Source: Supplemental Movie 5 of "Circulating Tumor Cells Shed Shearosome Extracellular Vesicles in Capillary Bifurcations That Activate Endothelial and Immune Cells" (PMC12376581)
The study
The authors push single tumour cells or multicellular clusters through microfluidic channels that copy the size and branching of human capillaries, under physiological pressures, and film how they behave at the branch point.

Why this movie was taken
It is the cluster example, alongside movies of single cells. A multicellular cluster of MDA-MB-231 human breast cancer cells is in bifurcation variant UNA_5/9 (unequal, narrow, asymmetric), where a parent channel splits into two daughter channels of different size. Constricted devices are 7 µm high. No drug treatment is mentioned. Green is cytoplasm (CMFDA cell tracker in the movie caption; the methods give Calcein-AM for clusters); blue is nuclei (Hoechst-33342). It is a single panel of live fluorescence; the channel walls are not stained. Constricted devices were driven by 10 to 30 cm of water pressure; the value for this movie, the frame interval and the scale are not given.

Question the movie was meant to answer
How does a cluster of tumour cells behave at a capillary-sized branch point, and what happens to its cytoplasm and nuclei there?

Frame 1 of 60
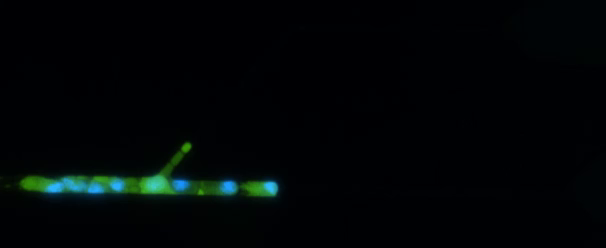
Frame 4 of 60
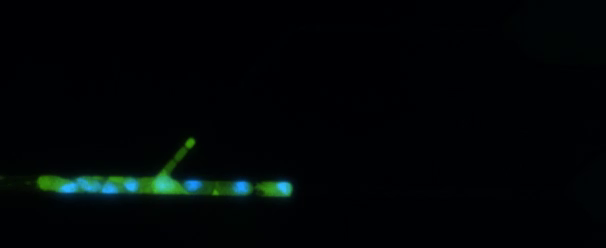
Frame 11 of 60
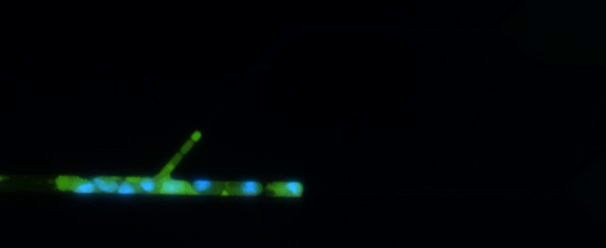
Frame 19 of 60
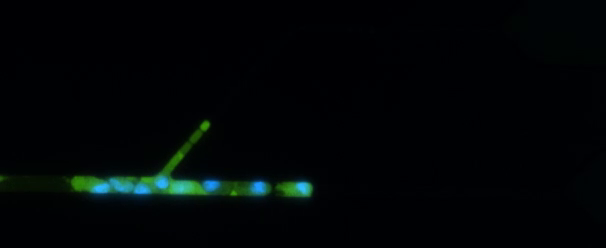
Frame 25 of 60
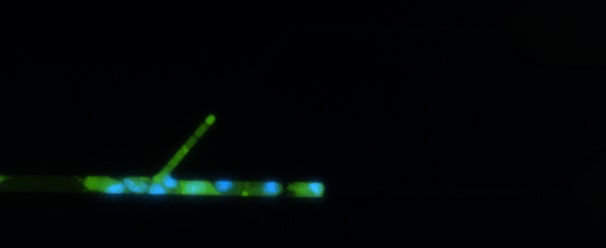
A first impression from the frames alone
The strand looks like a serial record of passing cells: segments of different tracker brightness are added at its base. Seen: dark breaks divide the strand from frame 1. Brighter segments appear at the base around frames 11 and 33, as new nuclei reach the mouth, and segment order is kept while the strand moves. The outermost pair stays paired to the end. Cells in the train also differ in tracker brightness. Inference: each passing cell may leave its own packet, so one passage could release anucleate fragments from several cells in order. One cell feeding in pulses is the main alternative.

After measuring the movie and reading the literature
Tumour cell clump's shed strand has several donors
In one film of a clump of cancer cells passing a tiny side branch, the nucleus-free strand left in that branch is built in order from pieces of different dye brightness that do not mix, and this is best explained by at least two cells contributing, though which cell gave most pieces is not proven.

At least eight tumour cells slide past a narrow side branch while a nucleus-free strand grows into it. Is that strand a record of several cells? In this one movie the serial record is real; the donor of each piece is mostly not proven.

Two tests that would decide it, differently coloured cells and a membrane dye, cannot be run here. A third, matching each piece to its donor by brightness, came out mixed. Using six of eight cells the match looks good (r = 0.87). Cells 6 and 7 proved to have dim cytoplasm (about 80-84); adding cell 6 as donor of bright spot B lowers r to 0.49, and the later four pieces give r = -0.33. Brightness also varies with position: the lobe feeding B reads 145-150 near the mouth. I therefore do not use the match as proof.

What is seen is this. Stripes enter at the mouth and never change order. Their dye levels hold. Dim and bright segments are equally wide although integrated dye differs about 1.7-fold, so thickness is not the cause. The step between dim segment 3 and spot A moves up the strand for about 40 frames without blurring. Its arrival is filmed: the brightest cell's nucleus-free cusp presses against the dim material in frames 1-9, follows it in, and is left behind as spot A by frame 12. That is one watched border, and it argues for two donors separated by membrane; the membrane is inferred.

Single-cell controls mostly agree. Movie 3 shows steps of only 1.06-1.11 and Movie 2's shaft 1.14-1.16 in its first two frames (1.43 at a narrowing neck), against 1.59-1.72 here. But Movie 2's tip bead differs about two-fold from its own shaft, so one cell can make a dim bead. No other opened movie shows a cluster.

The first reader's timing needs correction: bright spots form as cells leave the mouth, not as nuclei arrive. Weak dips inside one piece match no nucleus and look like beading, so pieces are not a count of cells. At release, gaps open at two borders, while the tip and segment 2 leave joined; if their donors differ, a mixed-origin pair is released, but both formed before filming.

The paper already reports that clusters shed more, probably because they hold more cells; Fig. S5A itself could not be opened. The group's later cluster paper concerns whole-cell separation. What remains is a visible sign of serial, unmixed contribution: a new detail of a known event, in one strand.

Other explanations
(1) One cell feeding in pulses, with uneven dye inside it. For: Movie 2's one-cell tip bead is about half the shaft brightness (61-66 against 110-138, near-full width), and lobes in this train vary up to about two-fold by position. Against: long full-width plateaus that neither mix nor fade, no such step inside Movie 3's strand or, in frames 1-2, Movie 2's shaft, and the watched change of material at the mouth in frames 1-12. About 10%.
(2) Beading or thickness alone. For: weak dips inside orange. Against: equal widths at 1.7-fold different dye. About 2% for the steps, likely for the weak dips.
(3) Two or a few donors with beading inside each piece, rather than a piece per cell. Fits everything measured and is included in the favoured reading; it is why pieces cannot be counted as cells.
(4) Tip and segment 2 from one cell. They formed before frame 1 and stay joined, and a bead can differ from its own shaft (Movie 2). About 30%.
(5) Bleaching, display or splice artefact. Against: stable plateaus and continuous tracks. The jump at frames 52-54 does not alter order. Under 1%.

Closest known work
PMC12376581 (opened in passages; source): same event; says clusters release more LEVs, probably because they contain more cells. Left as new: direct sign that different cells add to one strand in sequence and that contents do not mix. PMC13197843 (opened in passages; same group, 2026): clusters break up at bifurcations, with shearosomes frequent; whole-cell separation, no fragment donors described. PMC11042361 (opened in passages; preprint): same statements as the source. PMC13419584 (abstract opening only): neutrophil cytoplasts in lung capillaries. PMC7808575 (abstract opening only): shear breaks up clusters; not fragments.

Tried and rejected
Donor assignment of every packet by brightness: encouraging with six cells (r = 0.87) but weak once cell 6 is added (0.49) and negative for the later packets (-0.33); not kept. The first four packets read the same in either direction (reversed r = 0.99 against 0.95). One packet per nucleus: not supported. Thickness as the cause of the steps: rejected by widths. First crop missed the mouth. Supplement figure could not be opened.

